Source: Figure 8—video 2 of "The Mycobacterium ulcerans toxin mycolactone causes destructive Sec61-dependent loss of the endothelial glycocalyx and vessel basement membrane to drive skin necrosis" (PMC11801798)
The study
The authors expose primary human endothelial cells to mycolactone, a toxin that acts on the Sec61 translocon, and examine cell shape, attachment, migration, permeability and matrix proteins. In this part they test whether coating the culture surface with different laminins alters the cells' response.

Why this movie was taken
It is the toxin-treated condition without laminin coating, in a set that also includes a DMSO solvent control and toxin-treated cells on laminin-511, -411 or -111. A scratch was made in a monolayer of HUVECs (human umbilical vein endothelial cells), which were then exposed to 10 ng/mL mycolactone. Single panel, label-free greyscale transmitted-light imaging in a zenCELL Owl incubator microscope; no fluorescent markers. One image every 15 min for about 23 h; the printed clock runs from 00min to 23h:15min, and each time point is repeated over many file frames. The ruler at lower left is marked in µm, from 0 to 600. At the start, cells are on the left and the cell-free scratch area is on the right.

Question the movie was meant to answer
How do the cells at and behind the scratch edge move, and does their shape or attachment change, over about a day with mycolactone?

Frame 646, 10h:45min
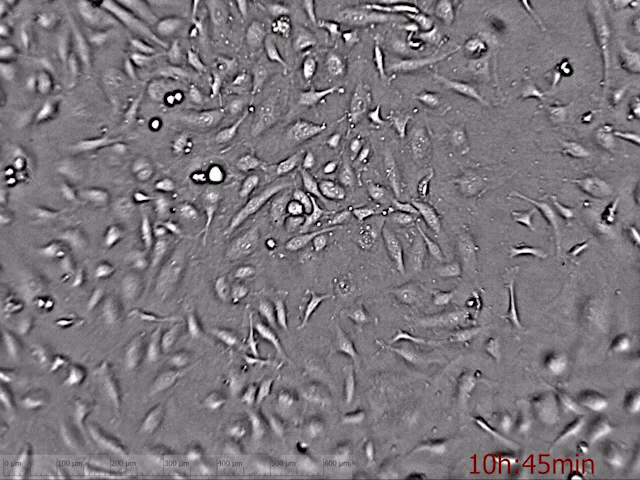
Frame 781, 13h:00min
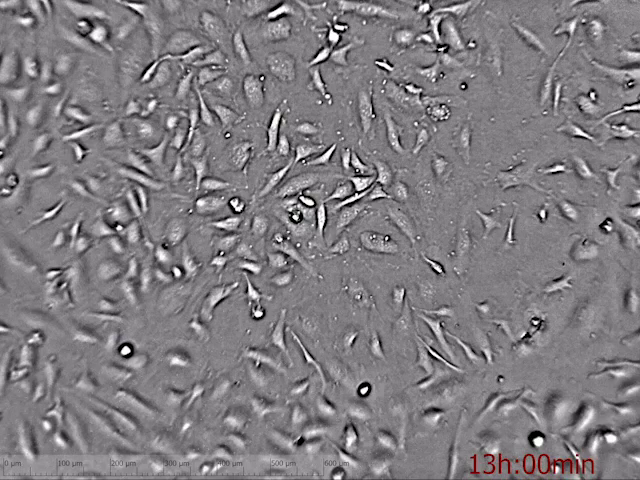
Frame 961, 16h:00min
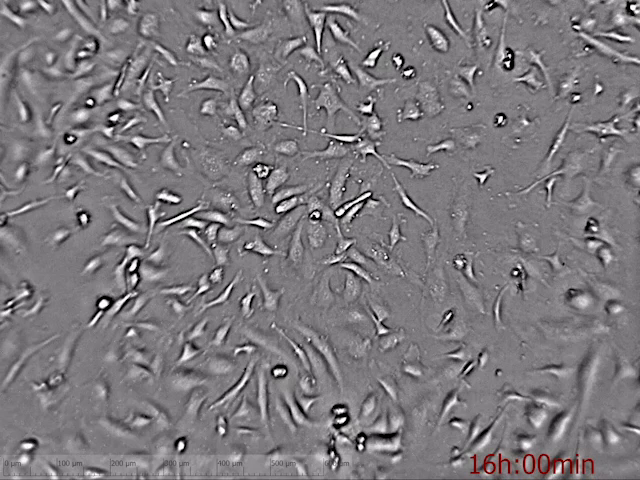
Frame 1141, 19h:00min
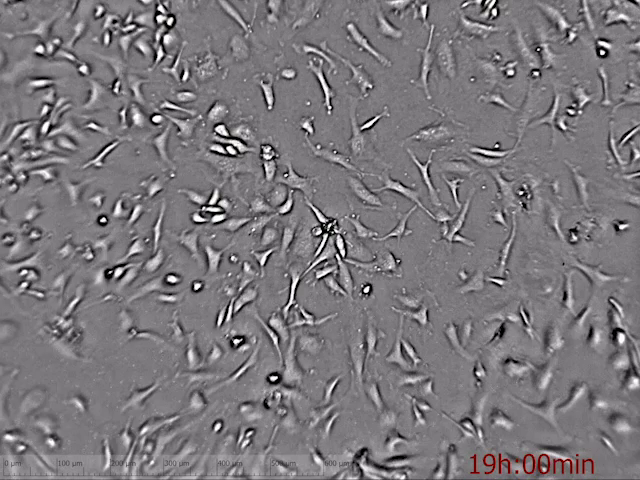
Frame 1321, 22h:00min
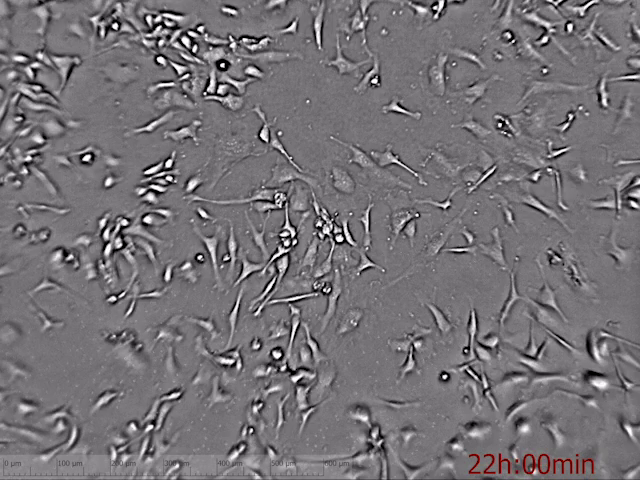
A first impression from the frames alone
Narrowing may follow division: daughters respread as slender or angular cells while some apparently non-rounding cells stay broad. Seen: from about 09h:45min several mitoses gave narrow daughters (a deep pair, an opposing pair in the gap, and a spindle plus a small curved cell after the 21h division). A few broad cells with a mottled nuclear region stayed flat among them, and none of the ones I could follow was seen to round up. Known: mitotic rounding dismantles much of the adhesion footprint, and each daughter inherits about half the protein. Inference: under Sec61 blockade a cell that divides must rebuild its footprint from a diluted, non-renewed pool, so division could be the moment a cell commits to the narrow shape. That would help explain why the response is so uneven. The notes treat post-mitotic shape as a confounder; it could instead be part of the mechanism.

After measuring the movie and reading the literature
Cells narrow with and without visible division
In toxin-treated blood-vessel cells many late-born daughters do come out thin, but some cells become thin without any visible division and some were thin before they divided, so division does not look like a necessary step towards the thin shape.

The test that would settle this, daughters against undivided neighbours at the same hour and place, could not be completed: automated daughter tracks merged sisters or jumped cells, and there is no nuclear label. Shape calls are by eye.

The reader proposed that under the toxin, division is when a cell commits to the narrow shape. The examples are real. I found 29 clear mitoses and about seven probable ones. Of about 11 readable divisions after 6.5 h, about nine gave a slender or angular daughter. In the gap at 09h45, a broad mottled mother left two angular daughters that stayed narrow for at least two hours. Some broad cells stay flat for six hours or more without rounding.

The rule does not hold. The reader's own 21h example came from a mother already a spindle for over an hour, and a probable division at 17h also had a spindle mother. Among 12 back-tracks read closely, two cells narrowed with no rounding in view; one went from disc to narrow lens and back to broad, so narrowness need not be a commitment. Their earlier history is unknown. Three of four readable early monolayer divisions gave broad or compact daughters, as did two later ones, though identity is uncertain in some. And about 72 daughters cannot account for a field of roughly 300 bodies that is mostly narrow by 23h, with only four clear mitoses after 15h. That is a rough bound, since cells enter and leave.

Evidence the other way: most readable mothers were broad or compact, not narrow, and one gap division gave angular daughters at about 7 h, before most of the field changed. So division may bring narrowing forward.

In other movies, laminin-511 with toxin shows early broad and later angular daughters, and laminin-111 shows one thin mother before a late division and one narrow pair that broadened. In DMSO about five of eight readable divisions gave broad daughters within an hour; the latest were slender or unclear.

The source paper already reports elongation from 8 h, rising with time, and treats cell-cycle arrest only as a migration confounder; Fig 8D and its supplement 4 plot cells in the scratch, not divisions. That daughters normally reuse the mother's footprint through adhesions is established. Time in toxin is the best account, at about 70%. Cause is untested. What is left is the weaker idea that division speeds narrowing.

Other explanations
1. Division is the commitment step (reader): about 5%. For: about 9 of 11 late daughters sets include narrow cells. Against: 2 narrow mothers, 2 of 12 tracks narrowing without rounding (one reversing), broad daughters, and too few mitoses.
2. Division is not needed but brings narrowing forward: about 25%. For: broad mother to lasting narrow daughters at 09h45, and event 11. Against: 20b and 40b. The deciding test, daughters against undivided neighbours at the same hour and place, was tried but failed because tracks merged sisters or jumped.
3. Ordinary post-mitotic smallness: contributes. DMSO daughters are briefly small, then about 5 of 8 broad. Does not cover the 09h45 pair, narrow for at least 2 h.
4. Position: cells in the gap are angular regardless; an undivided bipolar neighbour sits by the 09h45 pair. Not separable.
5. Focus artefact: unlikely for the in-focus central examples; left and lower parts are soft.
(Rivals 3 and 4 can act together with the main explanation.)

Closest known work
PMC11801798 (source, opened): same toxin and progressive elongation with time; no division analysis. Nearest on mechanism: PMC7614879 (opened at passages): in MCF10A, daughters normally take up the mother's footprint, guided by adhesions and retraction fibres, disturbed by Ras or adhesion loss; different cells, no Sec61 block. By abstract only: PMC10104879 and PMC6122981 (mitotic adhesion loss), PMC4125307 (mycolactone in L929 fibroblasts). Left as new: only the unproven idea that division brings toxin narrowing forward; I saw no paper testing it in a few searches.

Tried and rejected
Two-lobe matching picked up many spindles; ring detection used instead. The ring detector fails in DMSO because focus differs, and a transient-contrast detector over-calls, so mitotic rates are not compared between movies. Structure-tensor coherence stayed at 0.53-0.60 and did not show the visible narrowing: a whole-field measure that failed to support narrowing, probably because it is dominated by edges. Forward tracks favour slow, broad cells; back-tracks mostly fail early (median length 5 images). Daughter tracking merged sisters (8, 25, 30, 33, 34) or lost cells, so no mean daughter shape is given.

